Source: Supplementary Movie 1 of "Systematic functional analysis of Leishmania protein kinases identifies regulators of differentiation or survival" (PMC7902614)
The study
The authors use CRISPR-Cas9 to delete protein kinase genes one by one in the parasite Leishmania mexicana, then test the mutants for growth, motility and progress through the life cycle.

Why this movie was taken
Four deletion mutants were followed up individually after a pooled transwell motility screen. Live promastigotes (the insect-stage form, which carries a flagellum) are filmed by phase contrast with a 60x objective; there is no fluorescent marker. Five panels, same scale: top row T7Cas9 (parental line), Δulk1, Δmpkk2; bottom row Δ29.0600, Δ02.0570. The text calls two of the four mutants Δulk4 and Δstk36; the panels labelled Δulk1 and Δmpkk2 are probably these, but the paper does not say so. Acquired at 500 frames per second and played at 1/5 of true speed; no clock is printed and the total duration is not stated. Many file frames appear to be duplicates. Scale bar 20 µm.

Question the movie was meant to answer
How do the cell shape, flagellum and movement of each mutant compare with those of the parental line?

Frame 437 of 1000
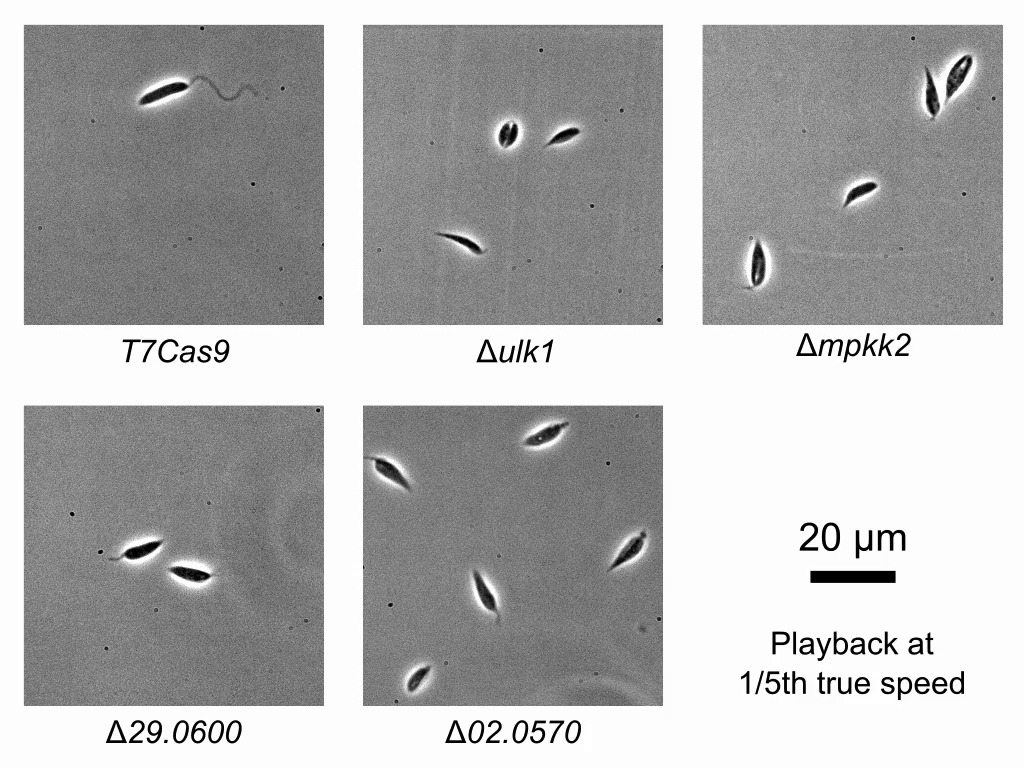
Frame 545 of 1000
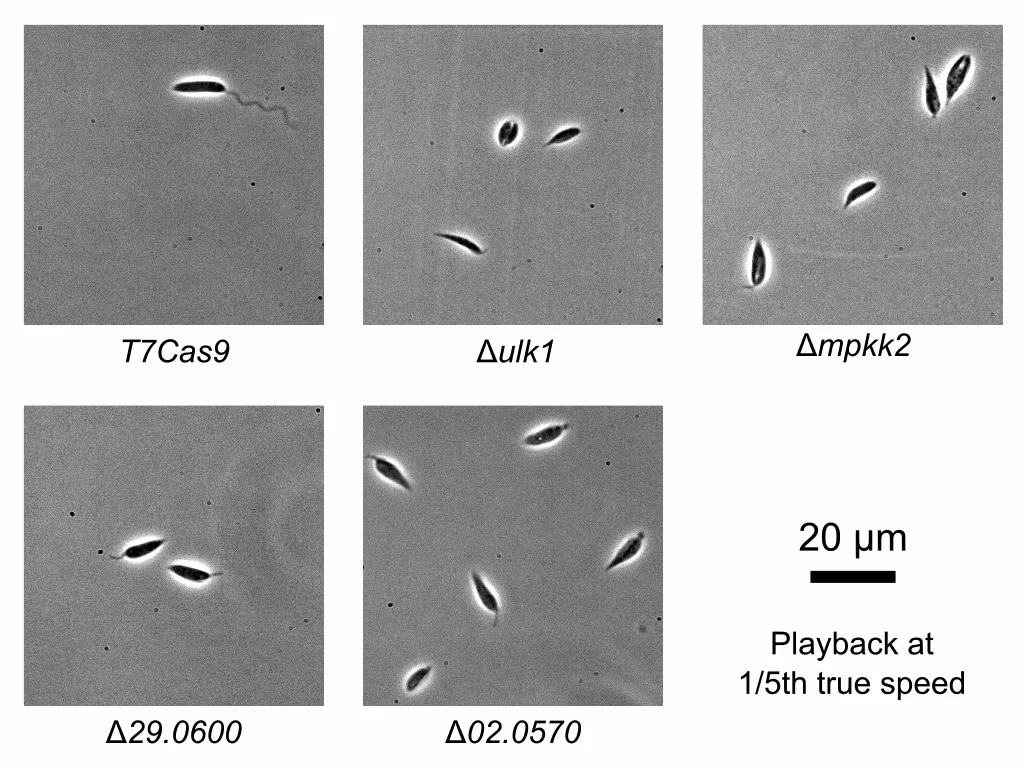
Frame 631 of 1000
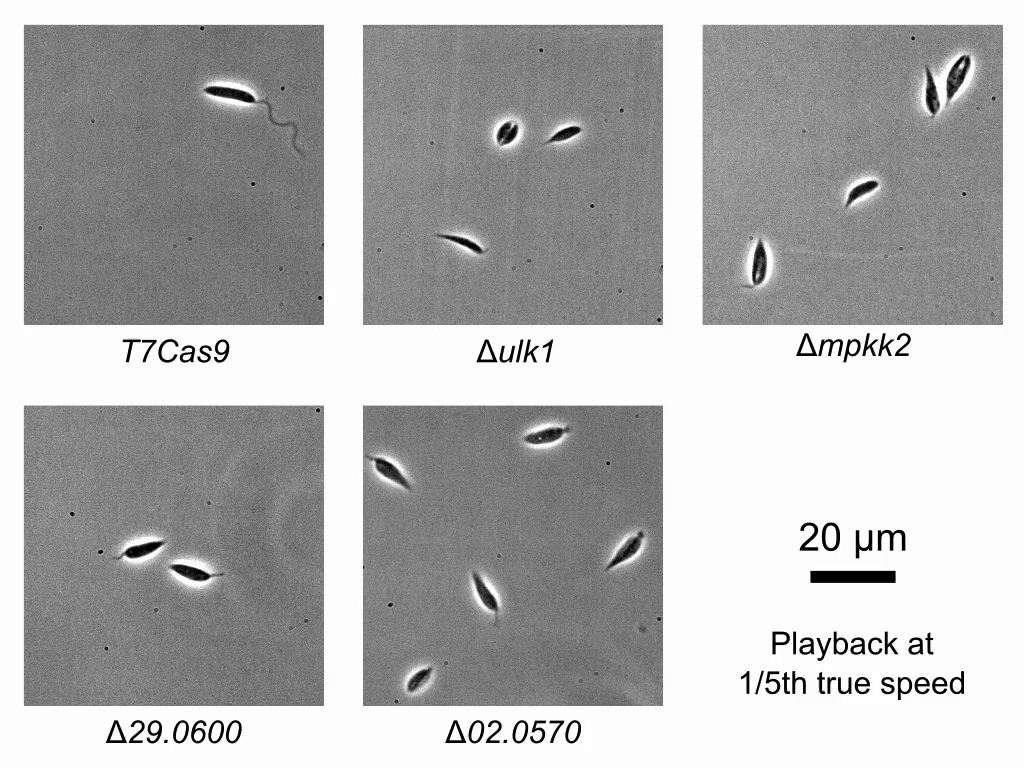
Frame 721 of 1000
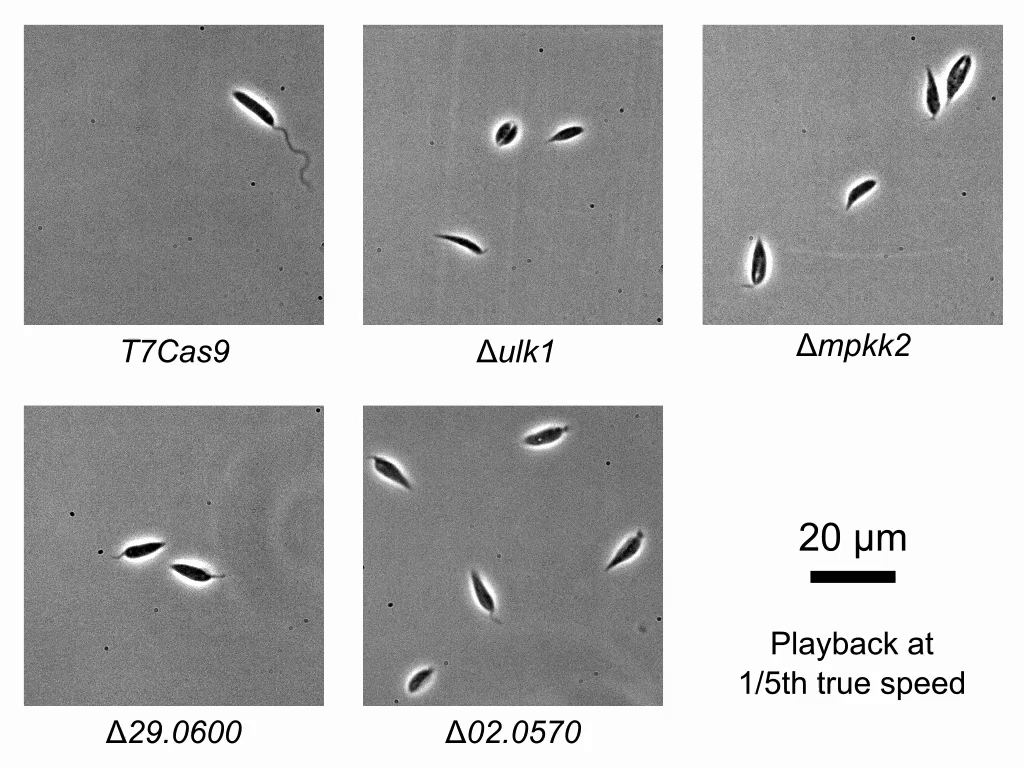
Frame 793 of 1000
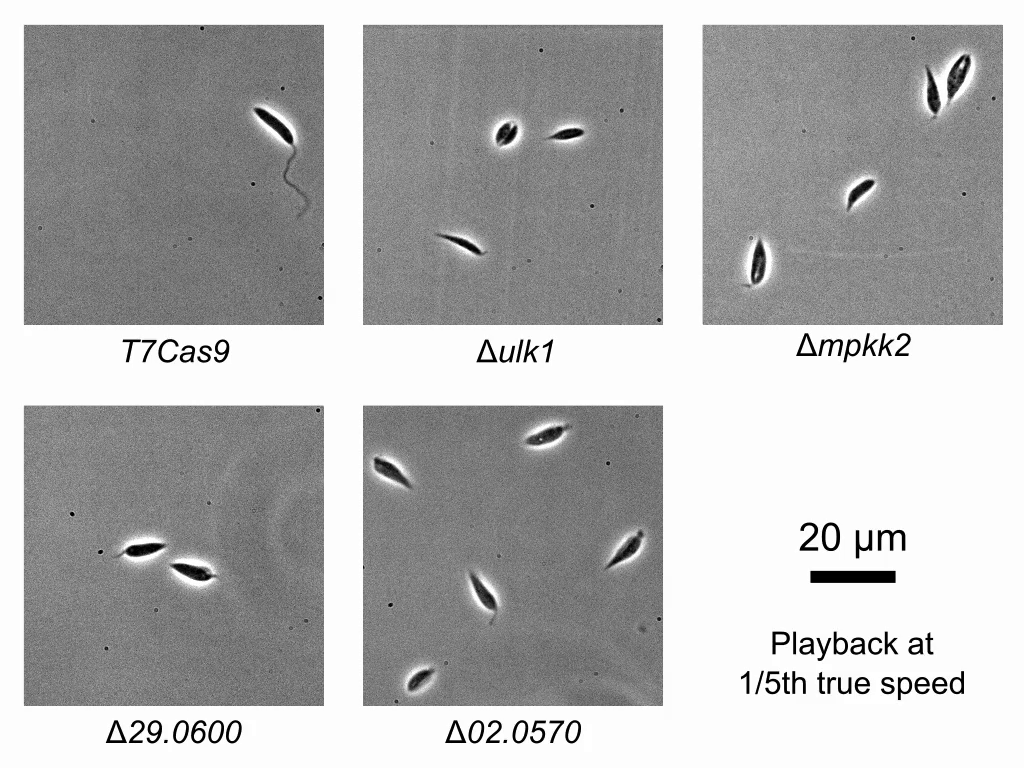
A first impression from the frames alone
The parental cell seems to swim and turn about 30% more slowly after the stumble near frame 450, with little change in beat rate. The notes describe the stumble as brief and recovered, but adding up their values suggests a lasting step. Before frame 437 the cell covers about 49 µm and turns about 137° in 436 file frames (about 0.11 µm and 0.31° per file frame). Afterwards it covers about 45 µm and turns about 112° in 552 file frames (about 0.08 µm and 0.20°). Body positions on the contact sheets give similar speeds: about 0.11 µm per file frame for 1-200 and 200-428, and about 0.08 for 428-545, 571-799 and 799-999. Beats stay near one per 8-9 file frames, so advance per beat falls from about 1 to about 0.7 µm. Path curvature and mean flagellar offset change little. This would fit a lasting drop in bend amplitude, or more drag closer to the glass. Body length looks unchanged, which argues against a large tilt out of the focal plane. It is one cell and one step, and the notes' distances are rounded.

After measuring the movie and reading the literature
A swimming parasite slows as its beat weakens
In one normal Leishmania cell, swimming became about 30% slower on average in the second half of the film, with weaker flagellar waves, fewer waves near the tip, and a mismatch between wave rates at the tip and base.

This is one cell with one onset, so nothing here counts for Leishmania in general. Replication and height above the glass could not be tested.

The parental cell pulls itself forward with waves that start near the flagellar tip and run to the base. The first reader noticed that after a stumble near frame 450 it swam and turned about 30% more slowly. That is correct: 0.116 µm per file frame before, 0.083 after (ratio 0.71, interval 0.66-0.76), with a speed change point at frame 443. Fourteen of fourteen stuck mutant cells show negligible drift, and no decoded frame is a duplicate. Turn per micrometre is unchanged.

Three parts of the reading need correction. It is not a lasting step: speed returns to 0.106 at frames 490-525 and 0.102 at 890-935. The onset is blurred, because beat amplitude was already falling from about frame 191. And the beat rate does change: near the tip it falls from 0.112 to 0.090 per file frame, while near the base no significant change is found. More waves thus reach the base than pass near the tip. Windows with at least two such extra waves number 3 of 11 before and 11 of 13 after. Synthetic single-frequency waves counted the same way show no such mismatch, but the extra bends are weak and their timing is only loosely tied to the stumble (2-3 of 23 circular shifts do as well). They are visible in kymographs and at frames 671-681.

Does the waveform explain the slowing? A resistive-force model using only the traced shapes and fixed drag predicts a ratio of 0.73; observed 0.70. After the stumble, predicted and observed speed correlate at 0.94. Restoring the earlier amplitude removes a bit under half of the modelled deficit; restoring the mean shape removes none. Against a fuller claim: extra base waves do not predict speed within either period, the model fits only moderately before the stumble (r = 0.59), and about 11% of the drop from frames 220-440 is unexplained. The body image darkens and widens slightly, so a small height effect remains possible. Trigger and molecular mechanism are untested.

The source paper's text, Fig. 6 and Supplementary Figs 5 and 6 contain no time course of beat or speed. Published accounts describe almost a single frequency along the flagellum, brief interruptions in normal cells, and irregular, incomplete waves in PFR2 mutants. This is therefore a modest new case of a known kind. Next: the same tracing on many parental cells at known height.

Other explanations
Greater drag nearer the glass: FOR: body mean grey level darkens from about 27 to 17-20 and width rises about 5%; the 11% residual. AGAINST: fixed drag predicts nearly the whole drop. Main cause 10%; minor contributor about 40%. Height not measurable here.
Gradual decline or slow wandering of gait instead of an event at 450: FOR: amplitude falls from frame 191, extra base waves were already seen in 3 of 11 earlier windows, speed recovers twice, circular-shift result weak. AGAINST: speed itself prefers a step. 40%; compatible with the waveform explanation.
Permanent two-state switch: speed returns to 0.102-0.106 twice. 15%.
Pure amplitude loss at constant rate, as proposed: restores under half the deficit; distal rate falls 20%. 10%.
Tilt: body and contour lengths constant. 3%.
Uneven frame timing: no duplicates; distal rate falls while the proximal rate does not, which one clock change cannot do. Frame-difference peaks every 90 ff also occur in another panel and look like codec keyframes. 2%.
Drift: excluded by 14 of 14 stuck cells.
Reversed base-to-tip beat: waves still run tip to base. 3%.
Base-tip mismatch as a counting error: synthetic single-frequency waves with noise, counted the same way, give equal base and tip rates (3 of 3). Against this defence: the synthetic noise level was chosen, not measured, and the extra bends are weak (threshold-dependent). 8%.

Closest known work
Nearest: PMC7595685 (opened, passages). Leishmania tip-to-base and base-to-tip beats from tangent-angle kymographs; waves stall at beat switches; PFR2 mutants have lower amplitude, variable frequency and wavefronts that do not run the full length. Same: weakened, irregular tip-to-base beat. Left as new: seen in one parental cell without beat reversal, with more waves near the base than the tip, alongside its own speed.
PMC12637542 (opened, passages): parental 25±3 Hz; 80% of cells beat 'continuous or briefly interrupted'; per-cell frequency prominence and phase linearity measured. So interruption in normal cells is known.
PMC6333917 (opened, passages): 126 cells, single prominent frequency along the whole flagellum; our late period differs.
PMC11971395 (opened, passages): 'almost a pure single frequency'; no proximal-distal difference in mutants with altered overall frequency.
PMC8238501 (opened, passages): run-and-tumble slowing at tumbles, no waveform resolved.
PMC7616081, PMC8323821 (abstracts only): noisy Chlamydomonas beating; resistive-force theory with measured waves.

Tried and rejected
My first reading, that extra mid-flagellar bends drive the slowing: not supported; no clear within-period correlation. A rise in proximal rate: not significant. Mean-shape change as cause: counterfactual shows no effect. Time warp and duplicates: rejected. Background-noise correlation as a frame clock: uninformative because of compression. Body wobble as beat counter: too irregular late, replaced by tracing. Body darkness as speed predictor: r = 0.54 overall but 0.03 before and 0.24 after. First and last ~20 frames discarded (smoothing ends). Seconds not assigned: file frame rate unknown.

